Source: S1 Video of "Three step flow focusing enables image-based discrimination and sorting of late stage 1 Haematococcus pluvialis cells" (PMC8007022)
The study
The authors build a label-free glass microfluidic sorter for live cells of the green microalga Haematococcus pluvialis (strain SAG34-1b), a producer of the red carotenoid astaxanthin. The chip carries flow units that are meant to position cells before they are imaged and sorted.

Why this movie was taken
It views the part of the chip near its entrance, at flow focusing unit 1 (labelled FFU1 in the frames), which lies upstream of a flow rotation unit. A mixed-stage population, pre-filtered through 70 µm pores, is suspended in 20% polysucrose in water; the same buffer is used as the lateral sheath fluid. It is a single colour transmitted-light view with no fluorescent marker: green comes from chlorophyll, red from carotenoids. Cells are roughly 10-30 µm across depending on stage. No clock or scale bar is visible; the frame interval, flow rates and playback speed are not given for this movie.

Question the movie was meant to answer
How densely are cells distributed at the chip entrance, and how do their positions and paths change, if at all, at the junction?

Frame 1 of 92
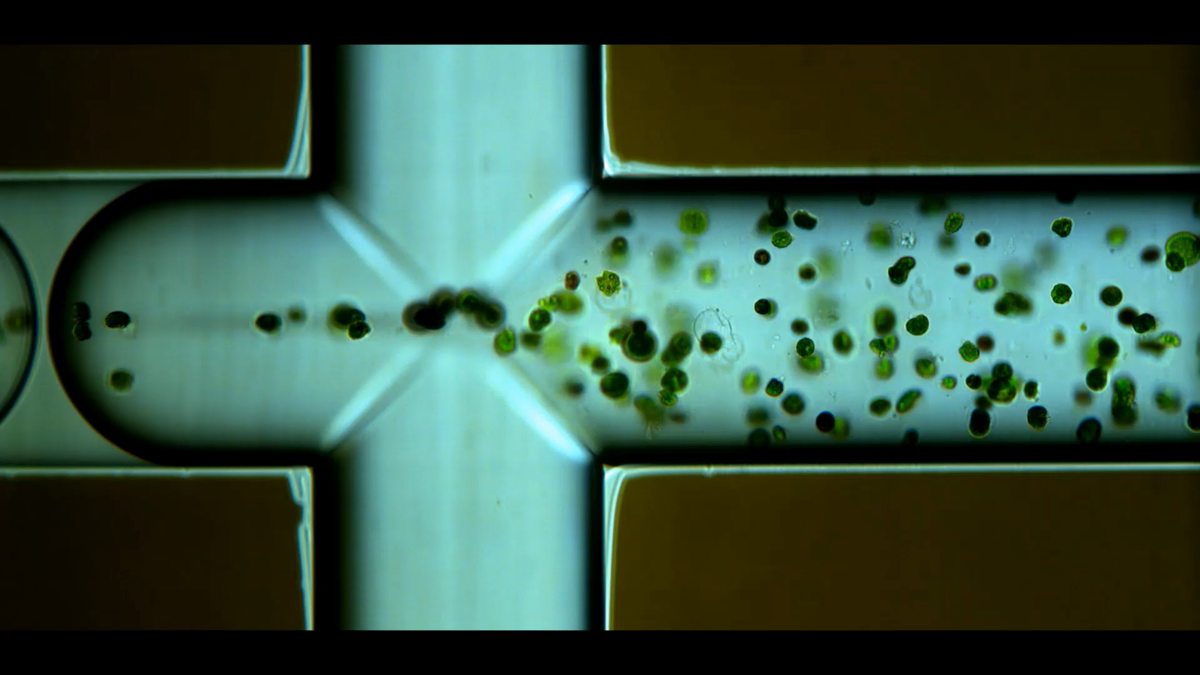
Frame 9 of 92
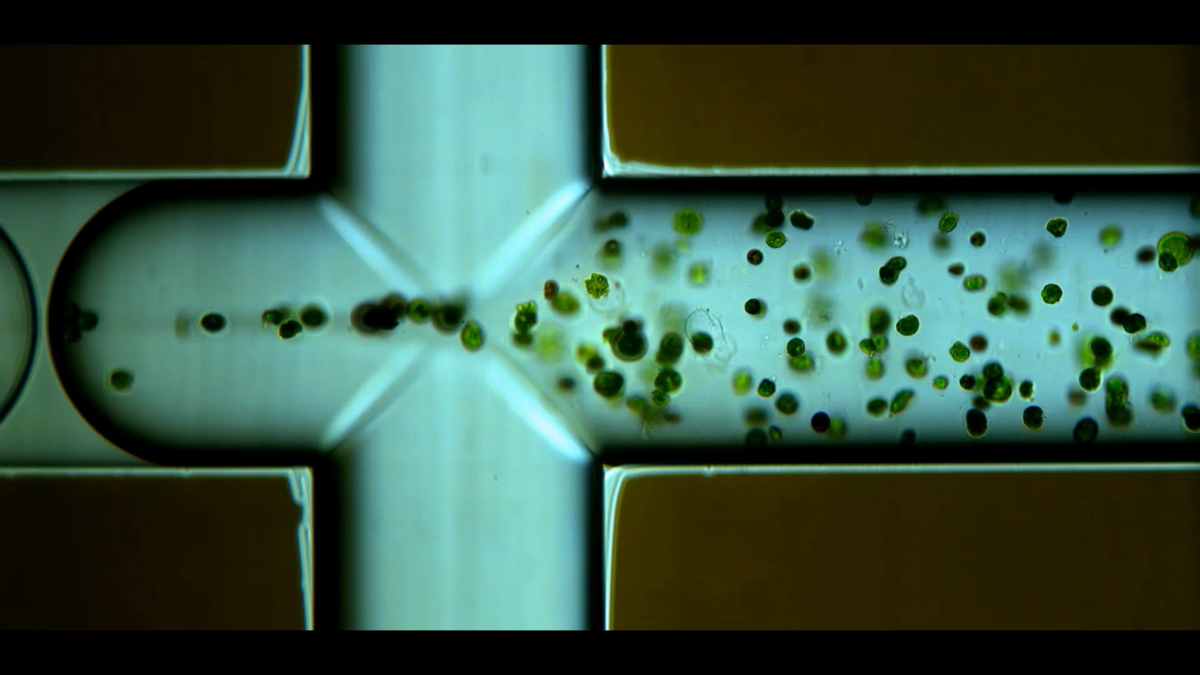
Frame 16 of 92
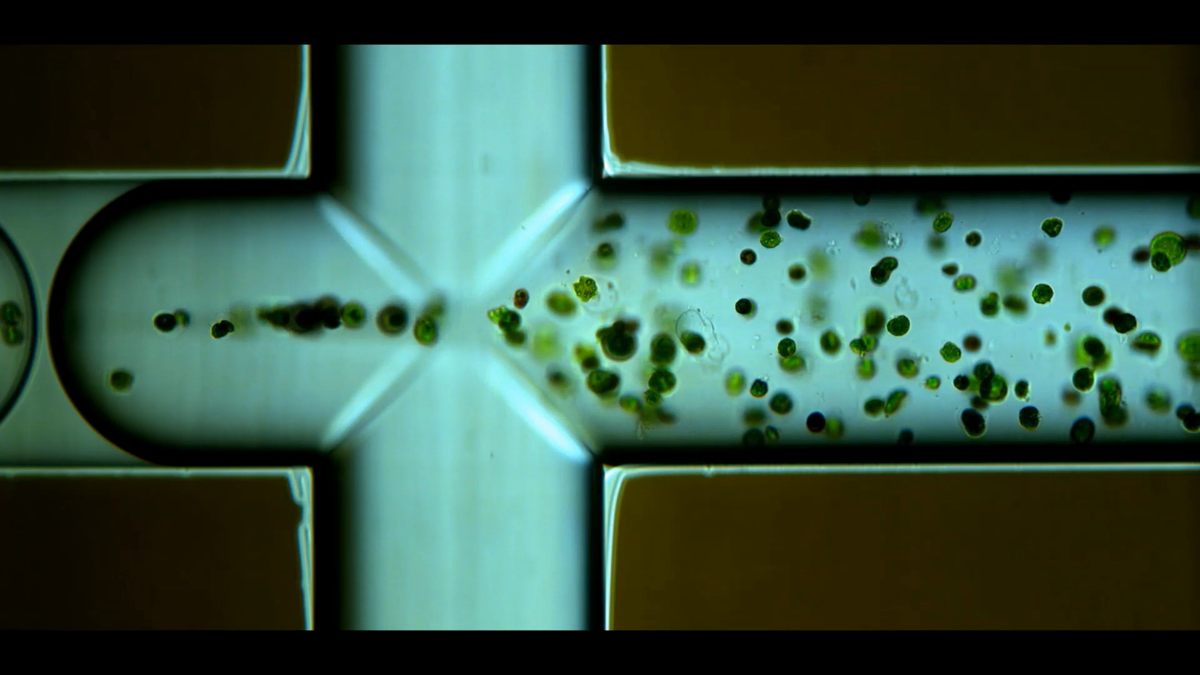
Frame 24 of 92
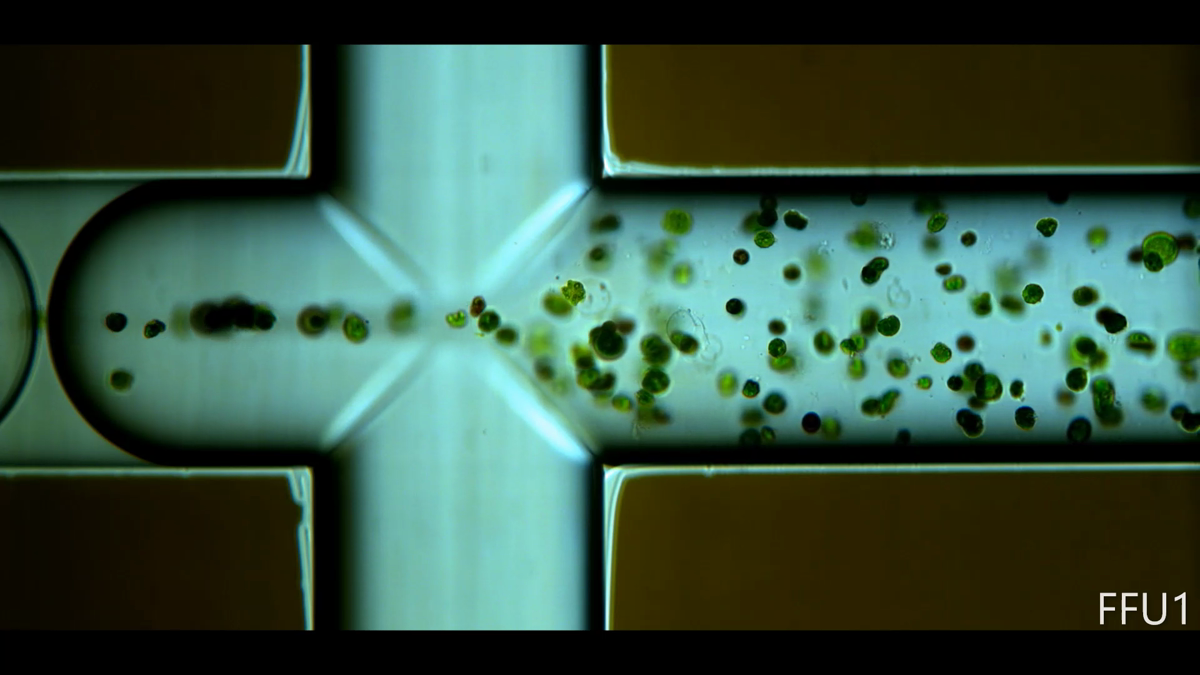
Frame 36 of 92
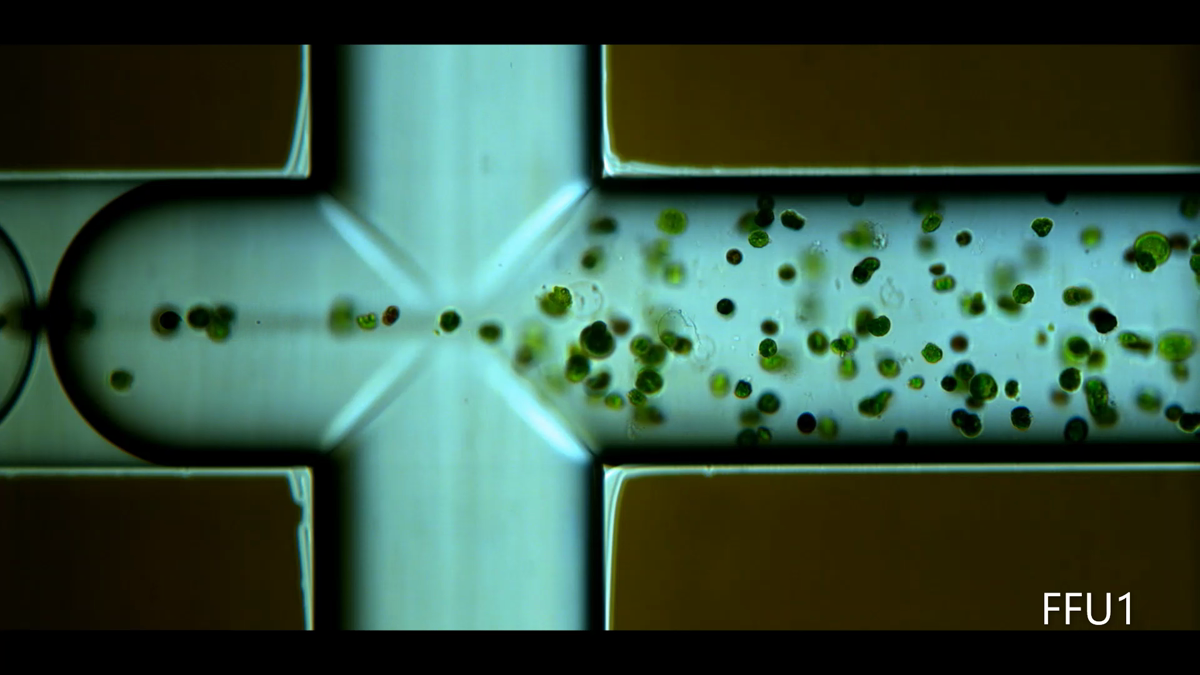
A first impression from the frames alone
A rosette of small units crosses the focusing junction as one bound particle. Seen: a chlorophyll-rich lobed body, traceable back to the early frames, keeps its rosette outline while it accelerates through the constriction (about 69-80) and beyond. The same flow separates cells that only overlapped. Known: H. pluvialis divides into several daughters inside a mother wall. Inference: an unreleased sporangium or tight clump passes the 70 µm filter and survives the extension, so it would reach imaging as one oversized object. No enclosing wall is resolved.

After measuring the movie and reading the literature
Lumpy green alga crosses the junction intact
One bumpy green body (a single example) keeps its outline size as the flow speeds up and pulls several, though not all, of its neighbours away, but it is only about as wide as a large single algal cell, and the movie does not show that it consists of several cells.

What would settle this, wall and nuclear stains on a magnified body, cannot be done from the movie. The claim of a daughter packet is therefore untested, and everything below concerns one body in one movie.

The flow junction squeezes a broad stream of Haematococcus cells into a thin sheet, and the liquid speeds up as it enters. Cells that merely lie close together should tend to be drawn apart, while a single body should stay whole. The first reader picked out one lobed green body and proposed that it is a packet of daughter cells that survives this stretching.

The body is real. It can be followed from the first frame almost to the last. Its speed rises about sixfold, yet its measured area stays at 449-485 pixels and its axes barely change. Its internal pattern matches itself better than any of 25 other objects does, except where it overlaps another cell. Of eight tracked neighbours, five move away, one of them from 20 to 80 pixels in 21 frames. Three do not: a cell close behind, a cell ahead and a speck, perhaps because of their depth. Spacings between its internal bright spots also changed by up to about two pixels. Slow tumbling or poor spot tracking could explain that, but I did not show that they do. It travels as one outline; strict rigidity is not shown.

The claim that it consists of small units is not confirmed. Averaged frames give one lumpy mass with a notched edge and a few round inclusions, with no complete boundaries and no surrounding wall. Nor is it oversized: about 24 micrometres by an inferred scale, large but within the range of objects in this movie. A large single cell would stay whole anyway, so survival of the stretching does not show that daughters are bound together.

The paper fits the ordinary reading. A supplementary figure shows a single green cell with a bumpy body, whereas the division stages in Figure 1 are smooth, distinct daughters in a visible wall. The text mentions multicellular stages, filters out clusters, and accepts only particles of 11.5-16.5 micrometres, so this body would be rejected. A later paper from related work also excludes clusters by size.

I judge a single uneven cell most likely (about 55%), a daughter packet possible (about 25%), and a contaminant or sick cell less so (about 15%). The other movie shows no repeat. As it stands the finding is ordinary: one bumpy particle that does not fall apart.

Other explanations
1. Unreleased sporangium or daughters in a mother wall (first reader), about 25%. For: the organism divides this way; Fig 1 draws two- and four-cell stages. Against: those show smooth, separate daughters in a visible wall; here there are no complete boundaries and no wall.
2. Contaminant colony-forming alga, or a dying or parasitised cell, about 15%. For: bright spots lie near the edge; Coelastrella is a known contaminant of such cultures, and parasitised cells are known. Against: nothing specific in the picture.
3. Loose clump of separate cells, about 4%. For: internal spot spacings were not constant. Against: area and axes are flat while 5 of 8 tracked neighbours move away; 3 of 8 do not, so the flow test is not absolute.
4. Tracking or compression artefact, about 1%. The body is plain in raw frames; only the last pair of frames is nearly identical (difference 0.04).

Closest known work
Nearest: PMC8007022 (source, opened), which describes multicellular stages, clusters and size gating, and shows a bumpy single cell in S2 Fig. What is left as new is only that one particular lumpy body crosses FFU1 without falling apart.
PMC8879709 (passages read): imaging flow cytometry of H. pluvialis; cells cluster at high concentration, clusters are excluded by size. No bound body followed through a junction in the passages read.
PMC13090026 (passages read): Microcystis colonies formed by division resist shear better than aggregates. Same idea, but a cyanobacterium under controlled shear.
PMC5391380 (passages read): Coelastrella as main algal contaminant; relevant to a rival only.
PMC7912770 (passages read): parasite stages on H. pluvialis; nothing matching in the text read.
PMC9221946, PMC4164365, PMC12113255 (passages read): division and resting stages; no flow test in the passages read.

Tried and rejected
Spacing between internal bright spots: came out not constant, but too unreliable to decide (two seeds merged from the start, more jumped after about 76). Early frames of the first backward track: wrong object. Enclosing wall in a stack of frames 59-75 and in radial profiles: none found, but no positive control on a cell with a known envelope, so absence is not proven. Colour against neighbours: not distinctive. Speck at constant distance as proof of a tether: rejected, since near-particle flow explains part of it. Literature search for sporangia in flow chips: nothing closer found.

